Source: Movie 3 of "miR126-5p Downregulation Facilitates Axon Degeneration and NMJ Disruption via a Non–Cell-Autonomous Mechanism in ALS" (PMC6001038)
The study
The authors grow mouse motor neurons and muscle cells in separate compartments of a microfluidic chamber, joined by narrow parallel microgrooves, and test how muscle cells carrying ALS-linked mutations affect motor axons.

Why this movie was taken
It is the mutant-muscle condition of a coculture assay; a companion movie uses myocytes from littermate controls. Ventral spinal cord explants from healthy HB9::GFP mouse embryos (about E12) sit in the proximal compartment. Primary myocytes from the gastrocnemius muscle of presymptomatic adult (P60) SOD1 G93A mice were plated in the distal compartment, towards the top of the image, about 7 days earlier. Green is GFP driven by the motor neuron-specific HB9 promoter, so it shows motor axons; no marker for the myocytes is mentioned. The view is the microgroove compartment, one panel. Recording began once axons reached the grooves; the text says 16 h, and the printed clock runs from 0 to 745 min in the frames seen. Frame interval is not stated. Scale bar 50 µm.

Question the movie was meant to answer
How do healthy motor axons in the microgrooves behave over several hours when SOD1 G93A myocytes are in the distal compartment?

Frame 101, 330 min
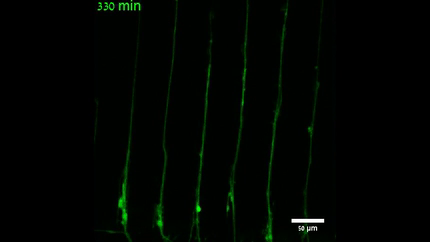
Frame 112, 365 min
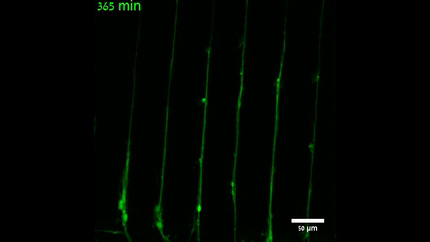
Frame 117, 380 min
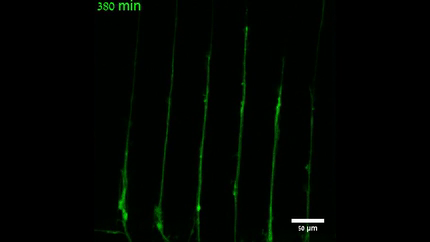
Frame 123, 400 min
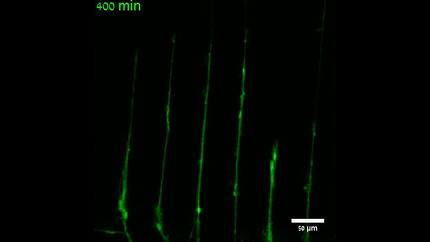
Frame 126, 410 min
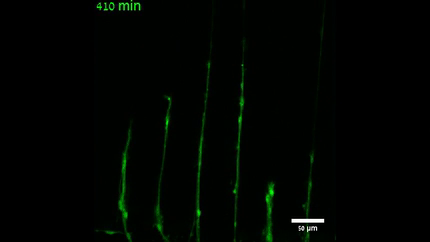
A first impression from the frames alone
Axons reverse at a shared time, not a fixed time after they leave for the muscle side. Seen: leaders leave the muscle-side edge of view at very different times (groove 5 by about 145 min, grooves 1, 3, 4 and 6 by roughly 190-240 min, groove 2 only by about 300 min). Yet the leader ends in grooves 5, 1, 2 and 6 return within about 50 min of each other (about 370-420 min), and some followers that never left view turn back from about 310-330 min. Groove 2 had about 100 min beyond view, groove 5 more than 220 min. Inference: a stereotyped delay after each axon meets muscle would spread the returns out, so a field-wide change fits better, such as a diffusible factor crossing a threshold, depletion of support, or an event in the explant. Grooves 3 and 4 are exceptions: their thin leaders hold for hours longer.

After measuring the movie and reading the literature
Nerve fibres in six grooves retreat, loosely together
In one chamber with ALS-mutant muscle, motor nerve fibres in six of six channels went from mostly growing to mostly pulling back within a loose window of about two to three hours, but six channels are too few to show that one shared event, rather than separate delays, set the time.

What could not be shown comes first. The claim that axons reverse at a shared time, rather than a fixed delay after reaching muscle, needs contact times, replicate chambers and enough grooves. Contact lies outside the view, no second mutant-muscle movie is posted, and the test possible with six grooves is inconclusive: switch times have SD 41 min, switch-minus-departure SD 53, and leader returns are no tighter than departures when all six are counted.

What is seen is still real. Healthy motor axons grew out along six grooves, and in 6 of 6 net motion became backward by 400-480 min. Pooled outward motion fell from about half of tracked windows before 300 min to 0.02 at 480-540 and did not recover. In 4 of 6 grooves the last ends came back into view within 55 min of each other, after departures spread over 143 min. In 4 of 6 grooves a follower turned while in view, at about 335-405 min; such axons had not left the view toward the muscle, which argues against contact as the only trigger. Frame order, background and scale bar show no artefact that would give this.

Two corrections apply. The change is broad, with groove switch times from 270 to 380 min and isolated reversals far earlier. The thin fibres in grooves 3 and 4 were not simply holding: beads on them slid back at about 1 um/min from about 400-410 min, although the most distal groove 3 bead held until about 480.

A shared influence remains my preferred reading, at about 55%, but its source is untested. The control-muscle movie shows no mass withdrawal by 535 min, yet has about three moving fronts and slows late itself. Mutant-muscle conditioned medium left wild-type axons as intact as wild-type medium did (6.88% v 7.47% degenerated), which weighs against a secreted factor alone. Direct Sema3A made axons fragment in place, unlike this withdrawal. Explant decline, lost support and coupling within bundles all stay open.

The paper reports retraction in this condition, but shows 0 and 8 h stills and percent crossing; I found no statement on timing. The nearest opened paper, from the same lab, shows delayed dying-back after distal oxidative stress in this kind of chamber. What is left as new is modest: a loose common timing in one movie, worth testing in replicate chambers with the groove exits in view.

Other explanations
1. Independent delay after contact, each axon alone (about 20%). For: six-groove spread does not exclude it; contact never seen. Against: dwell 150-268 min in the four close grooves; followers turn in view in 4 of 6 grooves.

2. Coupling within each bundle, with grooves coinciding by chance (about 25%). For: several fronts per groove, switch times 110 min apart, g3 and g4 late. Against: all six end net backward with almost no later outgrowth.

3. Explant or chamber decline, or cumulative imaging stress: one form of shared cause, about 25% of the total and about as likely as a muscle factor. For: outgrowth ends everywhere; control also slows late; a bright body moves in a neurite along the groove entrances at about 360-450 min, ambiguous; conditioned medium harmless to wild-type axons. Against: control shows no mass withdrawal by 535 min.

4. Direct Sema3A damage: Movie 2 axons bead and fragment in place with little withdrawal, a different form. Graded Sema3A is not excluded.

5. Splice, drift, focus, bleaching: rejected.

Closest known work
Nearest, opened: PMC4359927. Same lab, same type of chamber and HB9::GFP explants; 1 mM H2O2 on the muscle side gave degeneration starting distally after 3-6 h and spreading toward cell bodies. Same: delayed, hours-scale loss of axons in grooves. Differs: imposed oxidant and blebbing/fragmentation, not spontaneous retraction facing mutant muscle.
PMC6001038 (source, opened): reports the retraction; timing across grooves not described.
PMC10999686 (opened): bundled axon tracts contract collectively, 0.38 mm/day; integrated at both ends, over days, slower.
PMC6397200 (opened by keyword): same lab, SOD1 coculture; no reversal timing in passages seen.
PMC2842435 (abstract only): SOD1 G93A muscle did not induce terminal degeneration in wild-type mice.
Left as new: only the loose cross-groove timing in one movie, and the backward slide of shafts that look static.

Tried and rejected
Splice, drift, focus, bleaching as cause. Sign-changepoint per groove: unstable, g4 195 and g6 260. Distal-first order by thirds: inconsistent. Back-calculated turn time: 370, 373, 372 but 281 min for g5, hand-set speeds, implied overshoot 120-288 um; not used. Six-groove shared-time test: inconclusive. g4 basal swelling as evidence against an explant event: dropped, too noisy. Partial left-edge groove: gone by about 400 min but could be sideways motion. Base motility: no clear step. Movie 1 fading at 250-330 min: blocky compression, not used.

